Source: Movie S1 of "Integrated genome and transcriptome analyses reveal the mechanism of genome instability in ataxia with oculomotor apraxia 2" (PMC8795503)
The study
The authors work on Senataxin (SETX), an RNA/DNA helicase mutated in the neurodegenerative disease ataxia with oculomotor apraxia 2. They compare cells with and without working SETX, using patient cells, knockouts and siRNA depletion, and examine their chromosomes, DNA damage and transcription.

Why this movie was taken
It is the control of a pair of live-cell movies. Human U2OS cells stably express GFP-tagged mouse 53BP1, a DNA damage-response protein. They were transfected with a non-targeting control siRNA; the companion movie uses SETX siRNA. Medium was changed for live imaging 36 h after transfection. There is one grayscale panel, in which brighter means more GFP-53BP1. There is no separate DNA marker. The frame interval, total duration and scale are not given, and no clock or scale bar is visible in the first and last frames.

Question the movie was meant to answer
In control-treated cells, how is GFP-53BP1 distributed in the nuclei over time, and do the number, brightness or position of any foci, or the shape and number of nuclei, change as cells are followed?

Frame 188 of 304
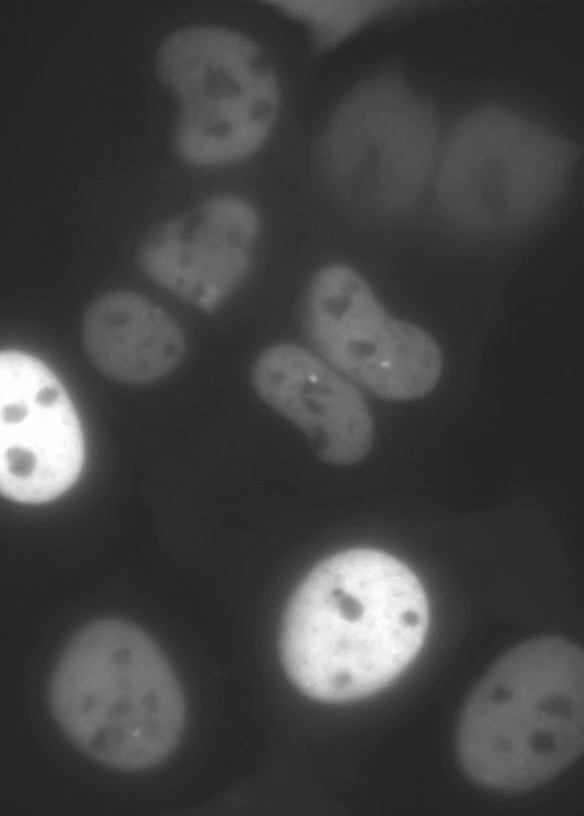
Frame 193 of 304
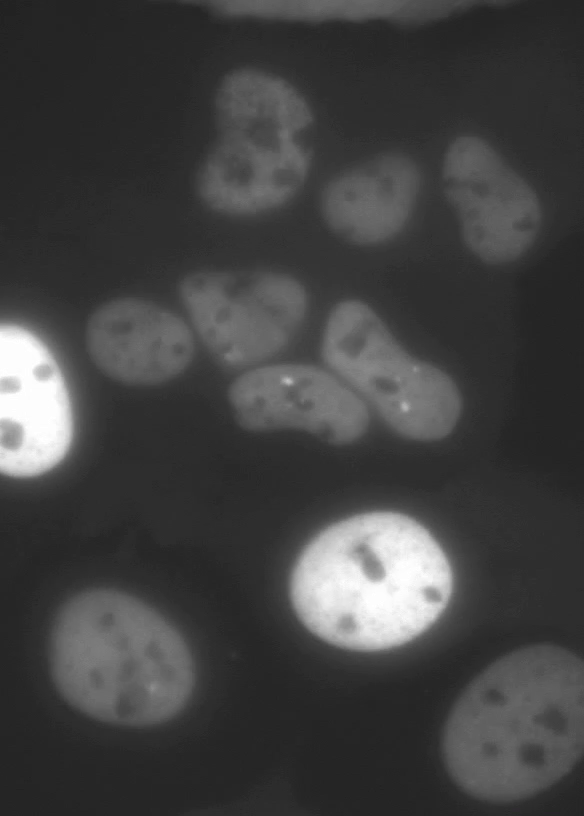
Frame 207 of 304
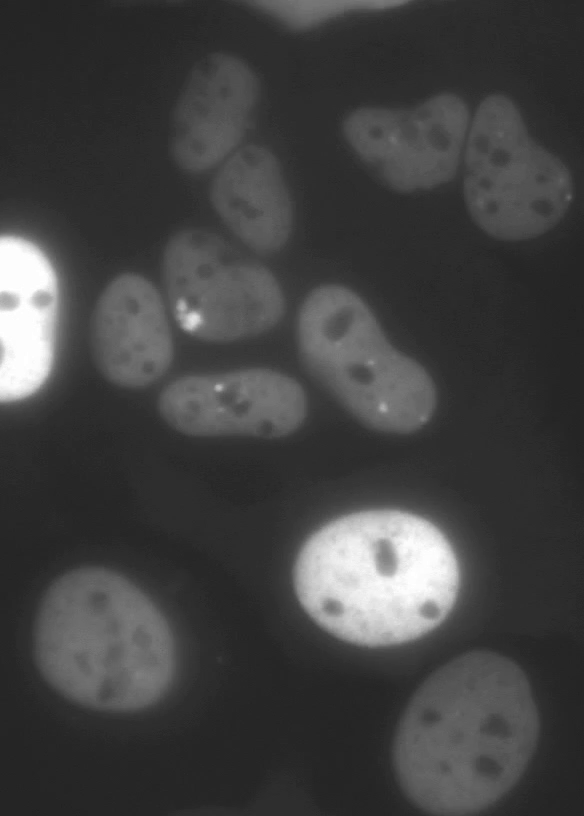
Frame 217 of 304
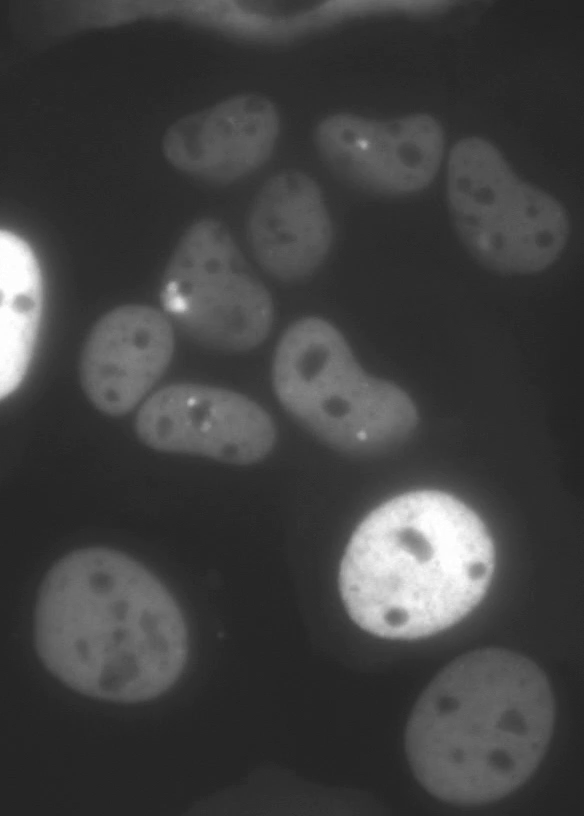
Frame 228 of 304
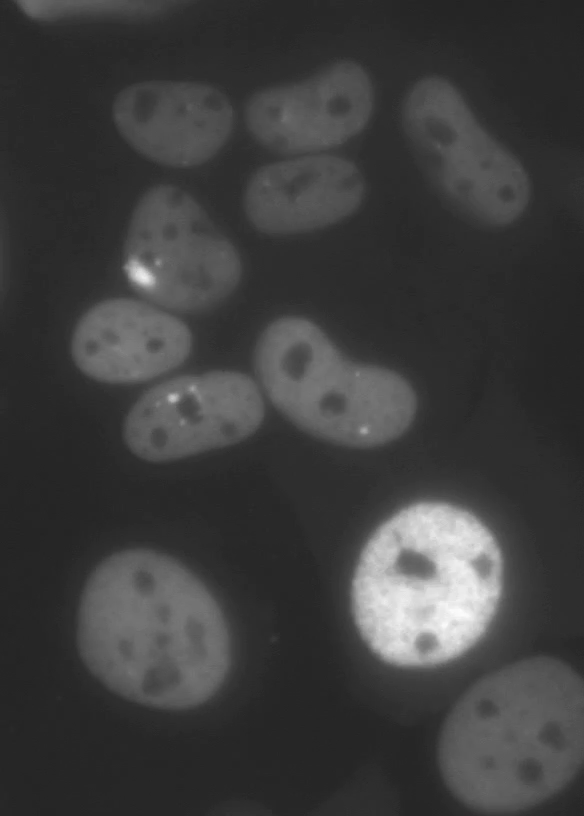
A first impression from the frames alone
A confined post-mitotic damage cluster intensifies late, at the end of the lobed nucleus near its sister. Seen: weak tip foci at 188-200 become several packed bright foci by 207, fuse into a dense patch by 226-234, then shrink without disappearing. Early on, the tip lies on the side near the sister; the sister stays clear at first, then gains one focus by about 234. Established: broken bridges or mis-segregated chromosomes can give clustered damage in one daughter. Inference: a lagging chromosome or chromatin bridge, reincorporated or broken at the division plane, could explain both the confinement and its position. No bridge is visible.

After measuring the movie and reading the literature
One daughter nucleus builds a lasting damage patch
In one of eight cell divisions seen in this movie, one daughter nucleus gathered a bright patch of a DNA damage protein about 25 frames after division and later lost most of it, while its sister showed a single weak spot; the movie cannot show what caused it.

What cannot be tested comes first. The movie has no DNA marker, and GFP-53BP1 leaves mitotic chromatin, so a lagging chromosome or bridge can be neither seen nor excluded; none was visible at 171-183. The cause is open.

The pattern itself is there. In 1 of 8 divisions, and 1 of 16 daughters, a lobed nucleus showed faint tip spots within about five frames of anaphase (about 180). These grew to a few foci by 196-198, a packed group by 207 and a dense patch to about 234, then shrank to small foci lasting to 304. The sister gained one modest focus at about 231-236.

The nucleus came into focus during the surge. Blurring sharp frames shows that contrast is strongly focus-dependent but summed signal is not. Summed signal still rises, by about 2-3 fold after allowing for the negative edge bias seen in the sister. The abruptness is partly optical.

Several measurements weaken a special reading. Isolated foci elsewhere reach similar contrast, and two low-contrast detections gave disc sums as large as the patch. Size, brightness and duration together set it apart, not brightness alone. The position near the sister is weak evidence: the early angles are 41-62°, against a one-in-three chance of 60° or less. The dumbbell mother and other misshapen daughters made no comparable patch, so shape is not a predictor. The diffuse nuclear signal falls as the patch forms, but so does the haze outside the nucleus, so I do not claim that the patch drains the pool.

Mis-segregated or bridged DNA remains the leading guess at about 45%. It fits confinement and unequal sisters, and inherited 53BP1 bodies are frequently symmetric between sisters. Ordinary inherited bodies follow at about 30%. Damage from squeezing is possible: crowding at 195-203 precedes the surge, though spots were already present, no rise around the nucleus was measured, and the spot beside the patch could not be measured at onset.

The SETX-depleted movie has one loosely similar event, an edge patch in a small nucleus from an abnormal division. Its divisions were not counted, so nothing follows about SETX.

The paper cites the movie only as showing 53BP1 bodies and micronuclei; Figs. 1, 7 and S1 show fixed cells. The nearest work I opened follows 53BP1 foci live in daughters of bad mitoses (PMC8035210). What is left as new is one pair's time course, which makes this an ordinary kind of event in a well-resolved single case.

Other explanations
1. Ordinary 53BP1 nuclear bodies inherited from the mother's under-replicated DNA, grouped by chance (about 30%). For: neighbours and cousin nuclei have G1 foci, some beside nucleoli. Against: such bodies are frequently symmetric between sisters, and here one sister stays almost clear for 50 frames.
2. Damage made during interphase, by squeezing or envelope rupture at the curved tip (about 15%). For: the surge follows tight crowding at 195-203. Against: spots predate it (186), and signal around the nucleus does not rise at onset (13-14 units at 184-204, then 8-10). But the ring next to the patch could not be measured at 199-207 because of crowding, so a local leak is not excluded.
3. Nucleolus-linked or other site-specific breakage (about 7%). For: late foci flank a nucleolus. No marker to test it.
4. Focus or segmentation artefact producing the whole event (about 3%). Against: visible directly, and the summed signal survives blurring.

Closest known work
Nearest opened: PMC8035210, live 53BP1-GFP in RPE1 daughters after disturbed mitosis. Same: foci in daughters after bad mitosis, arriving within 4 h in normal or misshapen nuclei, and late (2-11 h) and unresolved in multinucleated ones. Different: drug-induced, foci counted, no growing one-sided patch in a sister pair in the passages read. Left as new: only this single pair's time course.
PMC10131833 (opened): loss of a bridge-processing enzyme raises G1 53BP1 bodies; fixed-cell counts.
PMC7347108 (opened): bridges over two generations; broken stubs show little γH2AX in interphase and heavy damage in the next mitosis. Similar only if the dumbbell mother held a bridge chromosome.
PMC5751214 (opened): review; G1 53BP1 bodies are frequently symmetric in sisters, unlike here; mitotic stress is also a source.
PMC6051344 and PMC11224358: search abstracts only; micronuclear chromosome mis-segregation and repair.

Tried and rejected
Three automatic tracking attempts failed or leaked between touching nuclei; hand-set centres with watershed were used. A plain threshold and a local-background version were noisy; the disc sum with blur control was kept, with its edge bias stated. Visible bridge: none, but the marker is unsuited. Uniqueness by brightness: not supported. Pool depletion: withdrawn. Misshapen nucleus as predictor: not supported. Global leak at onset: not seen, local leak untestable. Searches found no direct match for such a patch.

